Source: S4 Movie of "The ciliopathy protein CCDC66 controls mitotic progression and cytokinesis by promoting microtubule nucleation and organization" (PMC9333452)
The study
The authors work on CCDC66, a microtubule-associated protein linked to ciliopathies and previously studied in primary cilium formation. They use siRNA to lower its level in cultured human cells and ask whether it has any role in dividing cells.

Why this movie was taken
It is one of a set of live recordings used to follow the fate of individual cells after control or CCDC66 siRNA. This one shows human osteosarcoma U2OS cells stably expressing mCherry-H2B (red, marks chromatin) and transfected with CCDC66 siRNA; imaging began about 48 h after transfection. It is a single panel, a small cropped field from a confocal microscope with a 20x objective, in an incubation chamber at 37°C. Images were taken every 6 min; the whole recording is given as 16 h in the caption and 12 h elsewhere, but this clip has only 12 frames. No clock is visible. The grey background channel is not explained in the paper. Scale bar 5 µm according to the caption.

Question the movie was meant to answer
What happens over time to the chromatin of a cell treated with CCDC66 siRNA, and what is that cell's fate?

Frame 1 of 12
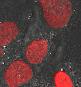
These U2OS cells are about 48 h into CCDC66 depletion, and all the nuclei in view are in interphase. Each cell carries mCherry-H2B in its nucleosomes, so the label reports how DNA is packed and moved; spindle, centrosomes and membrane are unmarked, and their behaviour must be inferred from the chromatin. The chromatin still fills smooth, rounded or oval nuclei, with no separate chromosomes, metaphase plate or fragments. The central nucleus is smaller and somewhat brighter than most neighbours, perhaps because its chromatin is denser or its DNA content or reporter level differs; the fine mottling is too close to image noise to be called prophase condensation. The very bright nucleus near the lower edge probably expresses more H2B or is more compact.

Normally, a cell entering mitosis condenses its chromosomes, breaks down its nuclear envelope, and builds a microtubule spindle that aligns them. The spindle checkpoint delays anaphase until kinetochores are attached. In U2OS cells this commonly takes well under an hour, so sampling every 6 min can catch its main steps. Because CCDC66 binds microtubules, its loss could plausibly disturb spindle assembly, alignment, segregation or cytokinesis, leading to delay, missegregation or death. The movie tests which fate follows, but one cell without a control here cannot establish cause.

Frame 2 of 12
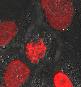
The central cell has entered mitosis: its chromatin has condensed into bright, coarse clumps, and the smooth nuclear edge has become ragged and notched. This fits late prophase or early prometaphase. Cdk1–cyclin B activity normally drives this step, with condensins compacting the chromosomes and phosphorylation of lamins and pores dismantling the nuclear envelope. The mCherry-H2B signal probably brightens because the same histones are packed into less volume. The knobbly outline suggests the envelope has broken down, although it is unlabelled. Apoptotic condensation is less likely, since it usually gives smooth, dense balls.

The chromosomes still occupy almost the whole former nuclear area, with no plate yet, as expected before spindle microtubules gather them. Neighbouring nuclei remain smooth and in interphase, so this is one cell's cell-cycle transition. Assuming the siRNA worked in this cell, CCDC66 loss has not blocked mitotic entry; any defect should appear in alignment or later.

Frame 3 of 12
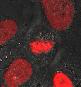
The cell has moved into late prometaphase and is drawing its chromosomes toward a metaphase plate. The condensed mCherry-H2B mass no longer fills the old nuclear area; it is now a compact band, much longer than it is wide. That shape implies a working, broadly bipolar spindle. Its microtubules are unlabelled, but they probably captured the kinetochores while motors pulled and pushed the chromosomes toward the equator, which would put the poles on the band's two long sides. A faint curved outline around the chromatin in the grey channel suggests the cell has rounded up, as cells normally do when the mitotic cortex stiffens.

The band is still thick, with an uneven, notched lower edge, so alignment looks incomplete. An ordinary plate still forming, one seen at a tilt, or a mild congression defect would all look like this. CCDC66 depletion therefore has not prevented chromosomes from gathering here. What matters next is whether the plate tightens and how long anaphase is delayed.

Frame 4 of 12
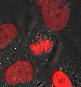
The cell is still in mitosis, but its chromosomes have become less orderly instead of tightening into a thin plate. The band has turned into a lumpy mass of two joined lobes, indented on both sides, with no separated sister sets. Normal anaphase would split the plate across its thickness, whereas these lobes lie side by side along its former length, so segregation is unlikely unless the spindle has turned.

The forces holding chromosomes at the equator are probably unbalanced. Weak kinetochore attachments, a distorted spindle or an extra pole could each bend or divide the plate, and a tilting plate could look similar. My earlier inference of a working bipolar spindle is therefore less secure. If kinetochores remain unattached, the spindle checkpoint should be blocking APC/C-Cdc20 and preserving cohesion. The chromatin remains compact, and the faint curved cell outline persists, with no sign of mitotic exit. A CCDC66-related alignment defect is plausible, but not yet shown.

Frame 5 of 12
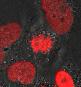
The cell remains in mitosis and has lost ground on alignment: its chromosomes have spread from the two-lobed mass into a broader, ragged cluster with knobs and short projections around its edge. There is still no thin plate and no pair of separating sister sets, so anaphase has not visibly begun. The mCherry-H2B stays bright and clumped, which suggests that Cdk1 activity persists and the chromatin has not decondensed.

One side of the cluster has a dimmer centre, as if chromosomes were arranged around a spindle pole or a ring were being seen partly end-on. A multipolar or disorganised spindle could produce this, but so could a tilted or rotating bipolar one. Chromosomes scattering again after gathering would fit poorly sustained kinetochore attachments, which would keep the checkpoint active. The clip may be subsampled from the long recording, so I cannot give the duration of the delay; my earlier reliance on 6 min between these frames was too firm.

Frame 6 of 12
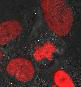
The cell is still held in mitosis, and its chromosomes have been rearranged again without forming a plate or separating. The ragged cluster has become a slanted, branched mass: a broad arm on either side of a thick middle and a short prong jutting out, with deep notches between them. Such repeated reshaping suggests that microtubules and motors are still pulling on the chromosomes without reaching a stable balance. Arms meeting at angles would suit a spindle with more than two poles, but a bent or tilted plate on a disorganised bipolar spindle remains possible. The dimmer centre has gone, so it gives little support for a lasting ring around one pole.

The mCherry-H2B mass remains bright and unfragmented, arguing against both mitotic exit and apoptosis so far. Continued checkpoint signalling from poorly attached kinetochores is the likeliest brake. The neighbours remain in interphase; one nucleus has acquired a cleft, probably through ordinary cytoskeletal deformation.

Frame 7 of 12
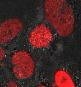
The cell has lost the arrangement of arms, and its chromatin has opened into a broad, roughly round, granular mass with no plate and no second chromosome set. So the cell still hasn't visibly segregated its chromosomes. The mass covers about a third more area, yet its mean mCherry-H2B signal has not fallen; the centre is dimmer and the signal is spread more evenly. More chromatin therefore seems to lie in the focal plane, as expected if a plate or disc of chromosomes has turned face-on.

Spindle rotation is thus at least as good an explanation as chromosomes scattering because spindle forces no longer hold them together. Cohesion fatigue, in which sisters are pulled apart during long arrests, could contribute to scattering, but in other cells it follows arrest with aligned chromosomes (PMC3149067), and no tidy plate was seen here. Mitotic slippage is less likely, because the chromatin has not dimmed as decondensing chromatin should, and the coarse grains and ragged lower edge do not show a reformed nucleus. There are no separate dense balls of apoptosis. The mass has also shifted by a good part of its width, more than its neighbours. The earlier case for a multipolar spindle gains no support here.

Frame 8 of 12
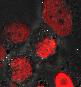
The cell has drawn its chromatin back together but still has not divided it. The broad granular mass of the last frame is now a smaller, slanted oval, brightest in a lobe at each end with dimmer chromatin between and along its flanks. The lobes remain joined, so they are not convincing as separated anaphase sets.

Renewed gathering suggests that spindle forces still act on condensed chromosomes and that checkpoint arrest persists. It weakens the idea that the chromatin was steadily decondensing through mitotic slippage, although a spread plate tilting toward edge-on would look similar. The chromatin has not broken into the smooth, dense balls of apoptosis.

The lower-left neighbour may now be in prophase: its cleft nucleus has shrunk by nearly a fifth and its H2B has become patchier, as when condensins begin to gather chromatin. Nuclear deformation could do some of this, and the mean signal has not yet risen.

The central mass has moved again by a good part of its width, and the left neighbour's nucleus has shifted and rounded. That much movement probably means the sampled interval is long, favouring a prolonged arrest, though its duration cannot be measured here.

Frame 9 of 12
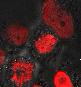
The central cell still has not divided its chromatin, which remains one compact oval of unchanged area. The two end lobes of the previous frame have merged into a somewhat more even mass, and no second chromosome set has appeared. That argues against the lobes having been early anaphase sets, unless they separated and fell back together. A small turn of the spindle or local reshuffling of chromosomes would be enough, with the checkpoint still blocking APC/C. The smoother outline leaves mitotic slippage possible, but the mCherry-H2B is as bright as before and coarsely granular, so there is no sign of decondensation, and there are no apoptotic fragments.

The lower-left neighbour has now entered mitosis. Its H2B has broken into bright, coarse clumps around a dark centre, and the smooth nuclear edge is gone. Such a ring fits the prometaphase rosette, in which chromosomes gather around the young spindle soon after envelope breakdown, with kinetochores on the sides of microtubules (PMC5832872). Its earlier cleft and patchy chromatin were therefore probably followed by true condensation. If this cell also carries the siRNA, CCDC66 depletion has again not blocked mitotic entry.

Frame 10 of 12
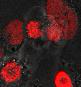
The central cell has probably left its prolonged mitosis by separating its chromatin into two groups. The single oval is gone. In its place is a compact two-lobed mass, pinched at the middle, and a separate, dimmer patch lies across a gap, over the edge of the large neighbouring nucleus. The two-lobed mass holds roughly two-thirds of the previous oval's area and signal, as expected if a chromosome set has moved away. Faint rounded outlines around both suggest daughter cells, though completed cytokinesis cannot be seen.

The simplest reading is a bipolar anaphase with one lobed or curved daughter set, the other lying partly out of focus. Segregation into three groups, two staying together, would need a multipolar spindle and is less supported. The patch could partly be overlap with the neighbour. APC/C-Cdc20 has probably become active, by checkpoint satisfaction or otherwise, and slippage into one undivided nucleus now looks unlikely.

The lower-left neighbour remains in mitosis: its condensed chromosomes form a tighter ring with a knobbly rim and a dimmer centre, most simply a prometaphase rosette or a plate seen face-on.

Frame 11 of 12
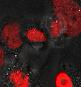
The central cell appears to have left mitosis and to be rebuilding two nuclei. The pinched two-lobed chromatin has become one smoother, somewhat dimmer almond-shaped body, as expected if Cdk1 activity has fallen and an envelope is re-forming around decondensing chromatin. The patch across the gap persists as a narrow, discrete body, now more clearly set off from the large neighbour's nucleus, so it was real separated chromatin and not mere overlap.

The two lobes probably ended in one nucleus, which further weakens a three-way multipolar division, although two groups from a multipolar spindle can be enclosed together. The second body looks much narrower than the first. That could mean unequal chromosome segregation, but an edge-on or partly out-of-focus nucleus would look the same, so I would not infer aneuploidy from it. No bridge or apoptotic fragments are evident, and cytokinesis remains unproven.

The lower-left neighbour is still in mitosis. Its ring has given way to an even brighter, ragged mass with a deep notch and no ordered plate, so its chromosomes are being rearranged on the spindle, or the ring has tilted; part of it may lie outside the field.

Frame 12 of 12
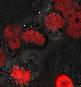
The central cell has survived its troubled mitosis and returned to interphase with two nuclei. Their mCherry-H2B signal has dimmed almost to that of the neighbours and to the cell's own level before mitosis, as expected when Cdk1 activity is low, condensin-driven packing relaxes and nuclei import protein through new pores. The narrow body has become a broad, rounded nucleus, so it was probably compact or seen edge-on before. The two nuclei now have nearly the same area and similar total H2B signal, arguing against grossly unequal segregation; smaller chromosome errors would be invisible here.

The other nucleus is elongated and slightly notched, perhaps a trace of its two-lobed chromatin. Two similar nuclei favour a delayed, bipolar division over a three-way one, and rule against slippage into one nucleus or death within this clip. The clear gap suggests two daughter cells, though a binucleate cell remains possible. Disturbed alignment followed by late segregation fits CCDC66 helping the spindle, but attributing it to depletion needs control cells.

The lower-left neighbour is still in mitosis when the clip ends: its chromosomes are a bright, ragged, two-lobed cluster with no tidy plate or separated sets, so its fate is unknown.

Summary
A dividing cell packs its chromosomes and uses a microtubule spindle to align them. The spindle checkpoint restrains APC/C-Cdc20 until kinetochores are attached. In this CCDC66 siRNA-treated U2OS cell, mCherry-H2B shows an interphase nucleus (frame 1), condensation (frame 2) and a thick band, probably a forming plate (frame 3). The chromosomes then became lobed, spread and regathered without settling into a thin plate (frames 4–9). Two chromatin groups were apparent by frame 10, and they became two interphase nuclei by frame 12. A second cell, the lower-left neighbour, probably began condensing in frame 8 and was clearly in mitosis from frame 9, with a chromosome ring (frames 9–10) and then a ragged mass (frames 11–12), undivided at the end. Spindle forces and checkpoint activity are inferred, since only chromatin is labelled.

Entry (between frames 1 and 2) and separation (between frames 9 and 10) lie 7–9 frame intervals apart. At 6 min per interval that is about 42–54 min, but the clip is probably subsampled. The two daughters relax to interphase within 2–3 intervals, against about 7–8 in the control movie, and interphase nuclei move further per frame than in most companion movies. If those run at 6 min, this interval is nearer 12–30 min, and the mitosis lasted very roughly 1.5–4 h. Spreading 12 frames over 12–16 h, for a mitosis of 8–13 h, fits poorly, because two successive frames (10 and 11) both caught still-condensed daughters. Without a clock none of this is exact.

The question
The movie answers partly. The cell condenses its chromatin (frame 2), partly gathers it (frame 3), fails to hold a tidy plate (frames 4–9), then separates it (frame 10) and forms two nuclei of similar size and H2B content (frames 11–12). Its fate is therefore probably a delayed but eventually bipolar division with survival to the end of the clip. In the control movie one cell goes from condensed to separated chromosomes in about four frames, roughly 24 min at 6 min per frame, so a delay here is likely. Apoptosis and slippage into one nucleus are not supported. The alignment defect is likely, although a turning plate could mimic some shapes. The exact delay, completed cytokinesis and accurate chromosome sharing are not established. With one control cell for comparison and no measure of CCDC66 here, the movie cannot show that depletion was the cause.

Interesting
1. The chromosomes gathered, spread and regathered (frames 3, 5, 7–8). This could mean unstable attachments, cohesion fatigue or a rotating spindle. In frame 7 the mass broadened without dimming, which favours a disc turned face-on. Cohesion fatigue in other cells follows arrest with aligned chromosomes (PMC3149067), which was not clearly seen here. I am moderately sure of the reshaping, but not of its cause. Z-stacks with labelled tubulin, centrosomes and kinetochores, plus siRNA-resistant CCDC66 rescue, would separate these.

2. The lower-left neighbour entered mitosis after its nucleus became deeply cleft (frames 5–8). The ring in frames 9–10 resembles a prometaphase rosette, a normal early stage (PMC5832872), but no tidy plate followed by frame 12. I am confident of mitotic entry; whether it is delayed like the central cell is a guess, as the clip ends too soon. Longer tracking of many siRNA and control cells would test it.

3. The cell made two viable-looking daughters after its troubled mitosis. In other cells, prolonged mitosis can trigger p53-dependent arrest of daughters (PMC4946878), but U2OS cells showed little such arrest even after a 4 h delay (PMC12316910). These daughters may therefore go on cycling, possibly with chromosome errors. Following them with p21 and cell-cycle reporters, and counting their chromosomes, would show whether they do.

